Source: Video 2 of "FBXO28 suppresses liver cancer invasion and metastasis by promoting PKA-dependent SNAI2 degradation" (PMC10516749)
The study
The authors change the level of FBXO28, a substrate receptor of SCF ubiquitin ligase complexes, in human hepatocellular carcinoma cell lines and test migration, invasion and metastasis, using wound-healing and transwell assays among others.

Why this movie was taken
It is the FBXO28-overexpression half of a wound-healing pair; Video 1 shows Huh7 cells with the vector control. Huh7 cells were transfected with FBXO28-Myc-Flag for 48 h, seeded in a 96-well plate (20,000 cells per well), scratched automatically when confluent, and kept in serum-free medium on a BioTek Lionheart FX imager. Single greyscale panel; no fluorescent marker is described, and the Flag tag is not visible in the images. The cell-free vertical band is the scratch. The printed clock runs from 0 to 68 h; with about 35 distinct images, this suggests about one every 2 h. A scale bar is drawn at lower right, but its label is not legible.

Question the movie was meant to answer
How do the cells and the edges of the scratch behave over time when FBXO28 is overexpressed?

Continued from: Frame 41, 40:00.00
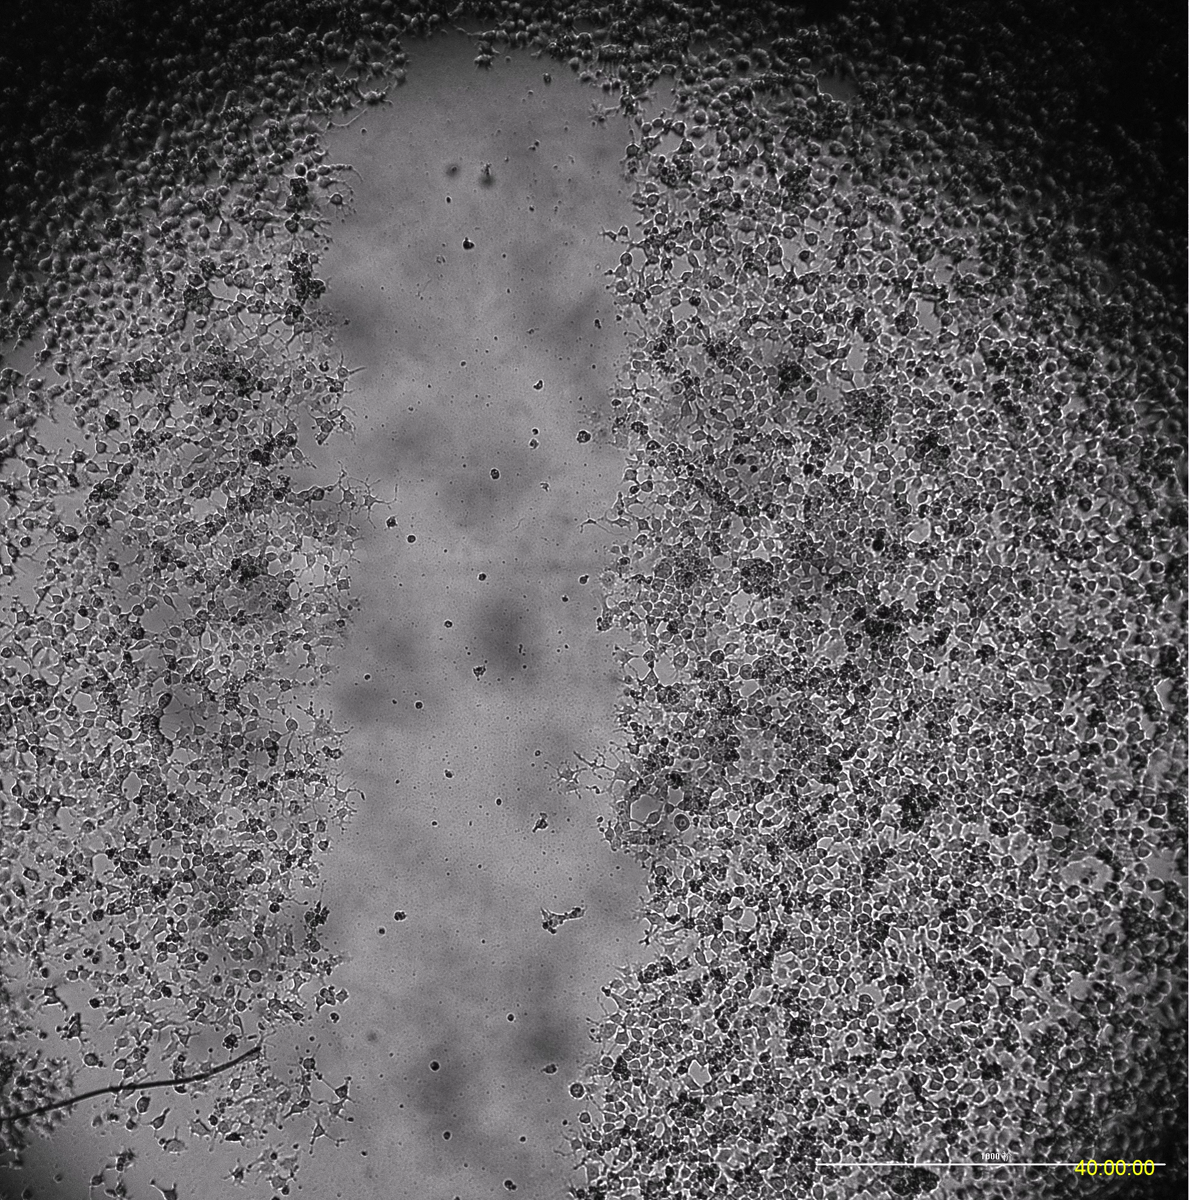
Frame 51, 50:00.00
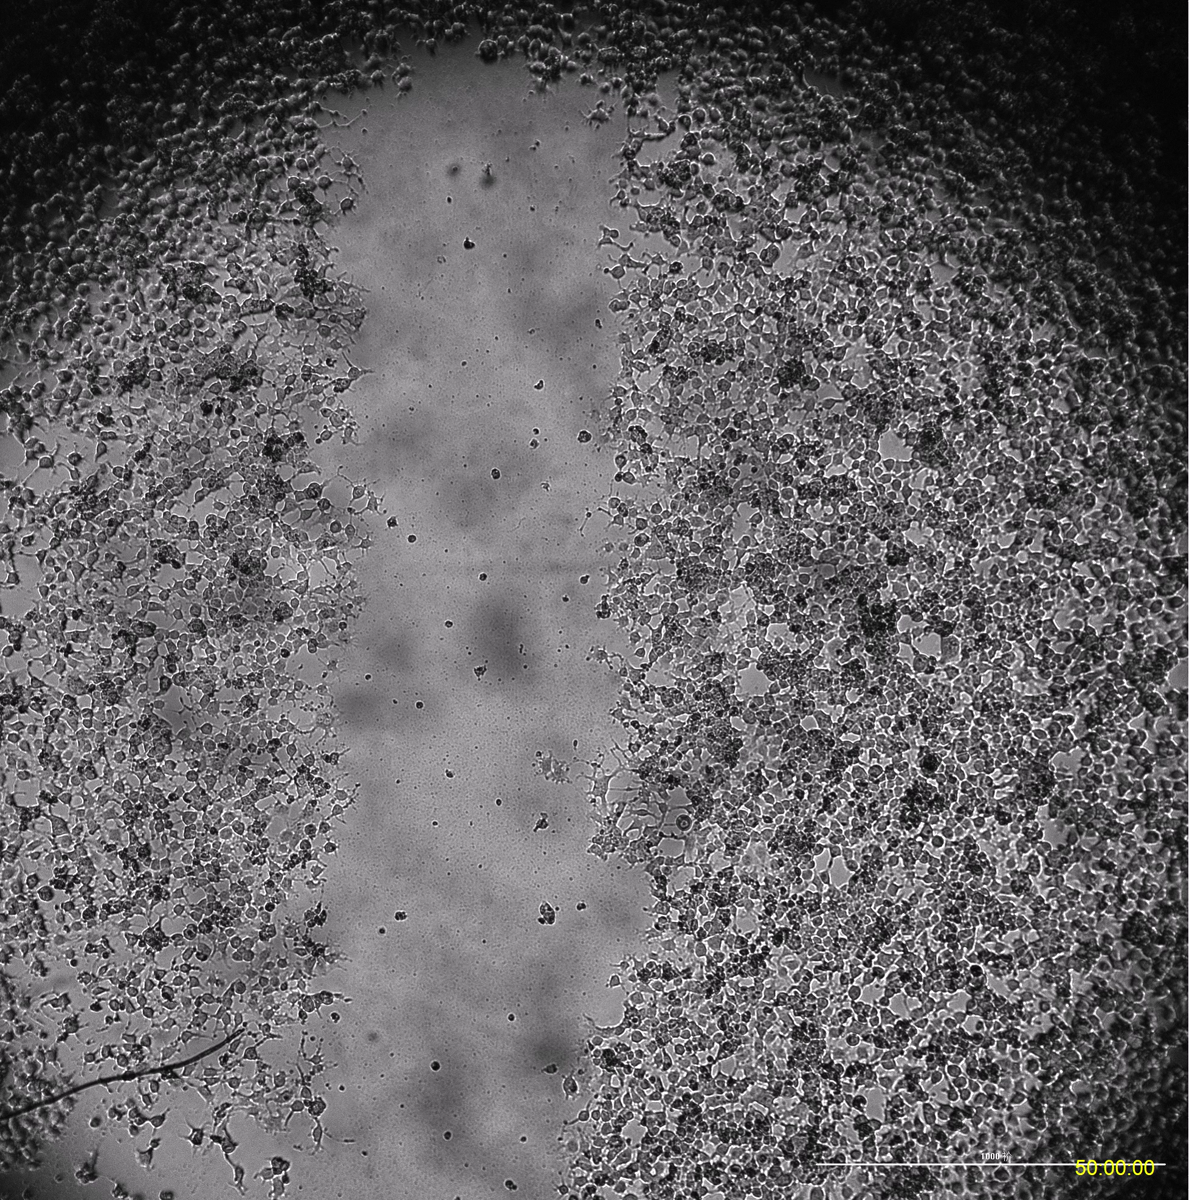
The denser bank is now opening from within while both edges creep on, leaving the gap about 17% narrower than at the start. Bare area inside that bank has grown by half or more since 40 h, as small patches become smooth-rimmed holes up to about two cells across between cells that stay joined. This suggests that cell-cell contacts still hold and carry actomyosin tension while anchorage to the plastic gives way; cells dying or detaching could also seed the holes. Tension directed inward would oppose any pull toward the wound. The vector layer, which is denser, shows only a few small openings at this time.

Edge gains remain local. On the sparser bank, cells near the rim and in the upper stretch move out by about a cell width, while the branched leader near the middle shortens its arms and its neighbours come up closer behind it. On the denser bank, the tip of the long arm breaks from its cell by about 42 h and stays behind as a small stranded piece. Elsewhere on that edge two thin, flat, spiky bodies stand ahead of the margin; they could be spread cells that have lost contact or cells starting to degenerate.

The stranded cluster in the gap stretches into a dumbbell by 44 h, then its bridge parts: one lobe is left as a small dark body and the rest draws in and becomes compact. Its contraction shows active pulling, but its viability is again uncertain.

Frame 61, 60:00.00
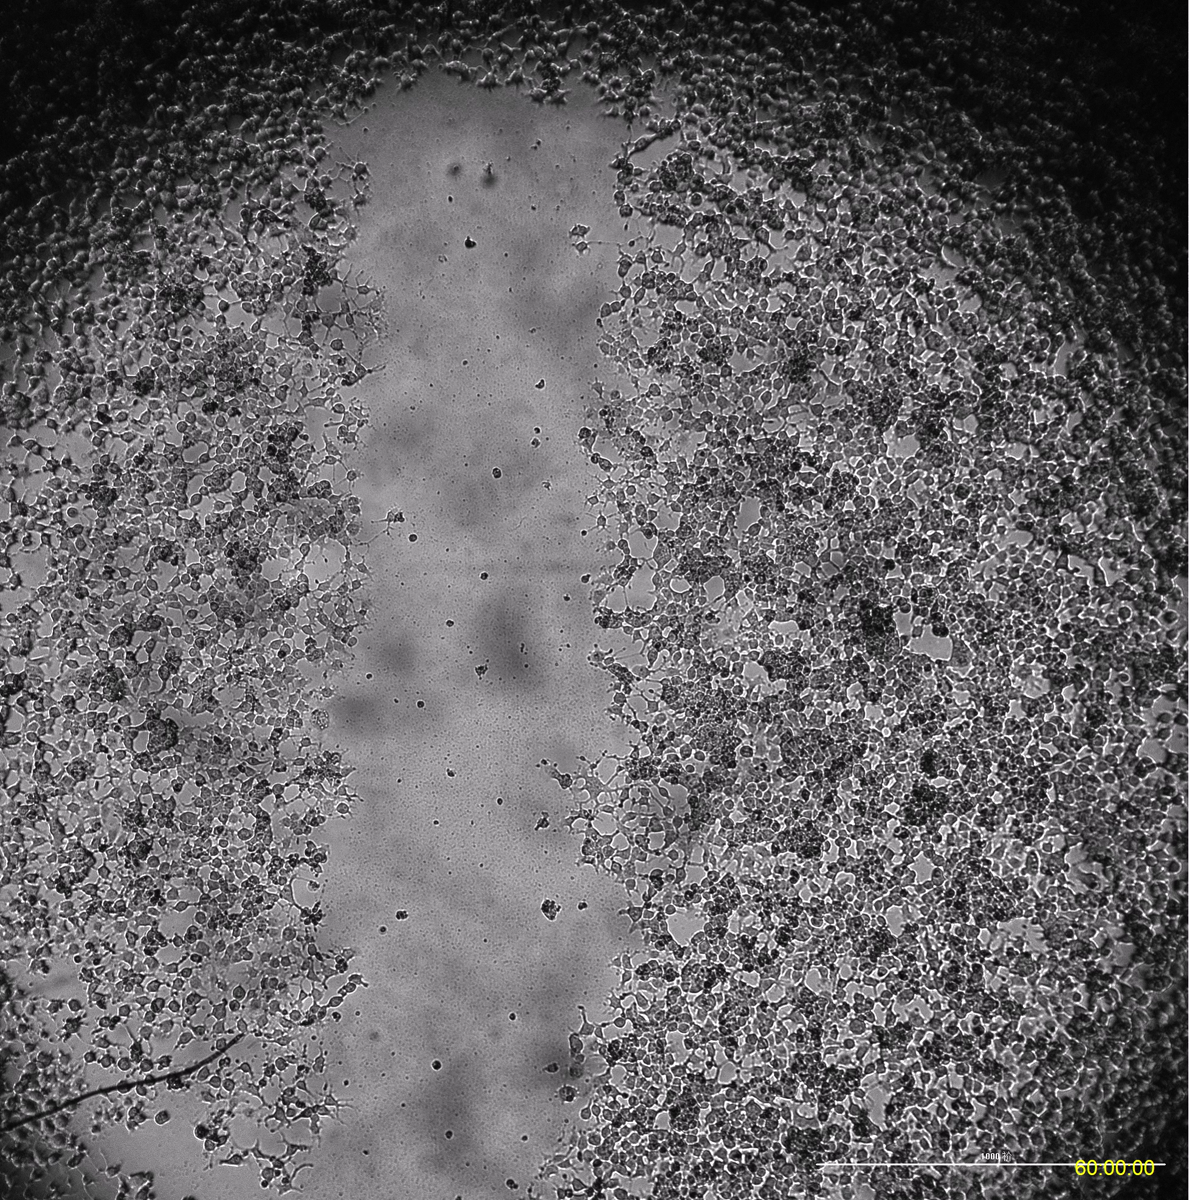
The sheet creeps further into the gap by up to a cell width or two along several stretches, and the wound is now about a fifth narrower than at the start. Cells at the rim move in from the end of the wound, star-shaped cells on the sparser bank reach outward, and the denser bank partly fills a notch. Open spaces linger behind some advancing cells, which stay linked by thin bridges, so the margin is probably stretching into a loose mesh instead of pulling a compact sheet forward. On the denser bank near the rim, two small branched cells stand ahead of their neighbours, tied back only by a long thread.

One cell on the sparser bank makes the clearest individual migration so far. It leaves its neighbours after 52 h, reaches a dark stranded fragment in the gap by 56 h and holds on to it, trailing a long thin process back to the margin. Single cells can therefore polarise and crawl even where the front barely moves.

Inside the denser bank, some holes enlarge or appear while others shrink. Such turnover suggests living cells are shifting, spreading and contracting, though loss or detachment may still contribute. The two flat, spiky bodies ahead of that margin contract, darken and are drawn back to it, which favours contractile cells over inert remnants. The vector-control gap has lost about half its width by this age.

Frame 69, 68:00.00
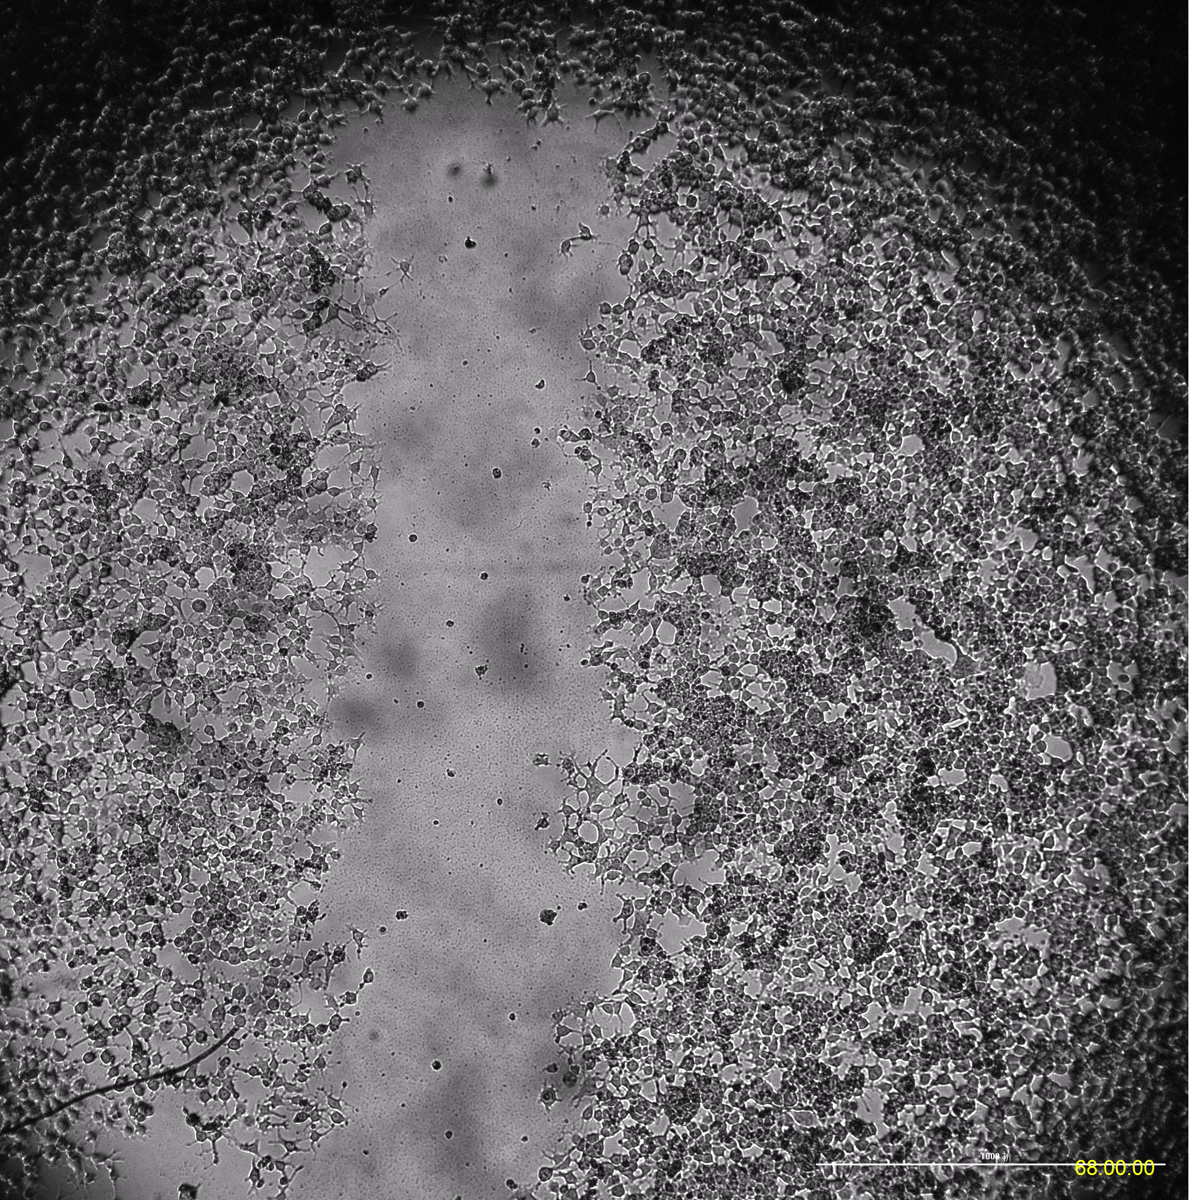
The sheet keeps creeping forward as a loose mesh, at its fastest pace yet, but at 68 hours the wound is still open from end to end. Cells at the rim and along much of both banks gain up to about another cell width, leaving the gap about 28% narrower than at the start, with each bank having advanced by a similar distance. The branched cells that lead the denser bank stay joined in open loops around bare plastic, with their followers attached, so some contacts hold or re-form while the cells spread apart. Near the rim of that bank, two forward cells remain tethered by a long thread.

Advance is still reversible. The cell that had reached the stranded fragment ahead of the sparser bank is gone from its outpost between 66 and 68 h, and both it and the dark fragment apparently reappear at the margin, roughly 90 µm back. Its trailing process probably shortened and dragged the fragment along, which would mean that these cells can generate strong traction.

Inside the denser bank, neighbouring openings lengthen and merge into one large curved hole, and another clears nearby while some narrow. Tension in a thinly anchored layer, with or without cell loss, could explain this.

Overall, these FBXO28-transfected cells remain motile but achieve slow, patchy, incomplete closure. The vector-control gap closes by about half over the same time, so the pair suggests slower closure with FBXO28, from one well each and with unequal density.

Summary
Huh7 cells close a scratch by extending actin-driven protrusions, gripping the plastic and pulling on neighbours through junctions. FBXO28 selects proteins for ubiquitination and could alter any of these steps, but the movie shows only cell behaviour. For the first 12 h the margins of a gap about 0.9 mm wide hardly moved; some edge cells rounded, and one rounded at 6 h and probably divided by 8 h. The gap was 3-4% narrower at 20 h and then closed slowly and fairly steadily: about 8% at 30 h, 13% at 40 h, 17% at 50 h, 22% at 60 h and 28% at 68 h, with similar gains on both banks and the last 8 h fastest. Throughout, single cells sent out thin, branched arms, often reversibly, ahead of bodies that lagged. Meanwhile dark rounded cells gathered into clumps, and from about 40 h smooth-rimmed holes opened in the denser bank; some later shrank while others enlarged or merged. The front became an open, bridged mesh, and the wound was still open at 68 h. Tension, weak anchorage, cell loss and serum-free stress are plausible causes of the loosening, none of them tested here.

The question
With FBXO28 overexpressed, the edges advance slowly, unevenly and incompletely: a stationary start (0 and 12 h), local arms with a slow advance (30 h), then a looped, bridged margin without a compact front (50 and 68 h). The companion vector-control gap narrows by about 12% at 12 h, a fifth at 20 h, 40% at 40 h and about half by 68 h. The pair therefore suggests that FBXO28 overexpression slows closure, with most of the difference arising in the first 40 h. The comparison is one well each. The vector well began with a narrower gap (about 0.75 mm) and a denser layer, and much of its lead came from one bank; its other bank ended about as far forward as the FBXO28 banks. Density, unseen expression in individual cells and some division remain alternatives, so the movies alone do not prove a direct effect on motility. Other work gives no single expectation: FBXO28 promotes degradation of the EMT regulator SNAI1 in lung cancer cells (PMC13579309) but promotes invasion in pancreatic cancer cells (PMC10333084).

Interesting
First, holes open and remodel inside the denser bank (40-68 h), far from the scratch. Junctional tension may be exceeding adhesion to the plastic, or dying cells may be seeding gaps. The vector layer shows smaller openings, mostly late, so the loosening is not unique to FBXO28; it may come earlier here because of lower density, stress or FBXO28 itself. A death dye, paxillin and E-cadherin imaging, low-dose blebbistatin and density-matched wells could separate these.

Second, the sparser bank fills bare patches away from the wound: in its outer part the bare area falls steadily to about a third of its starting value. Its advance may be general spreading into free space and not a response directed by the wound. I am confident of the filling but only moderately of its meaning, because division or settling cells could contribute. Nuclear tracking with a proliferation inhibitor, and comparison with unscratched sparse wells, would test it.

Third, single cells pull hard even while the front lags. One crawled out to a stranded fragment (52-56 h), held it for about 10 h on a long trailing process, and by 68 h both had apparently snapped back to the margin; another stranded cluster stretched into a dumbbell and parted (44-46 h). Contractility may therefore be adequate and firm adhesion at the front limiting. My confidence in the events is fairly high, but low in this reading. Traction-force microscopy with paxillin imaging and a fluorescent FBXO28 fusion would test it and show whether expression predicts it.

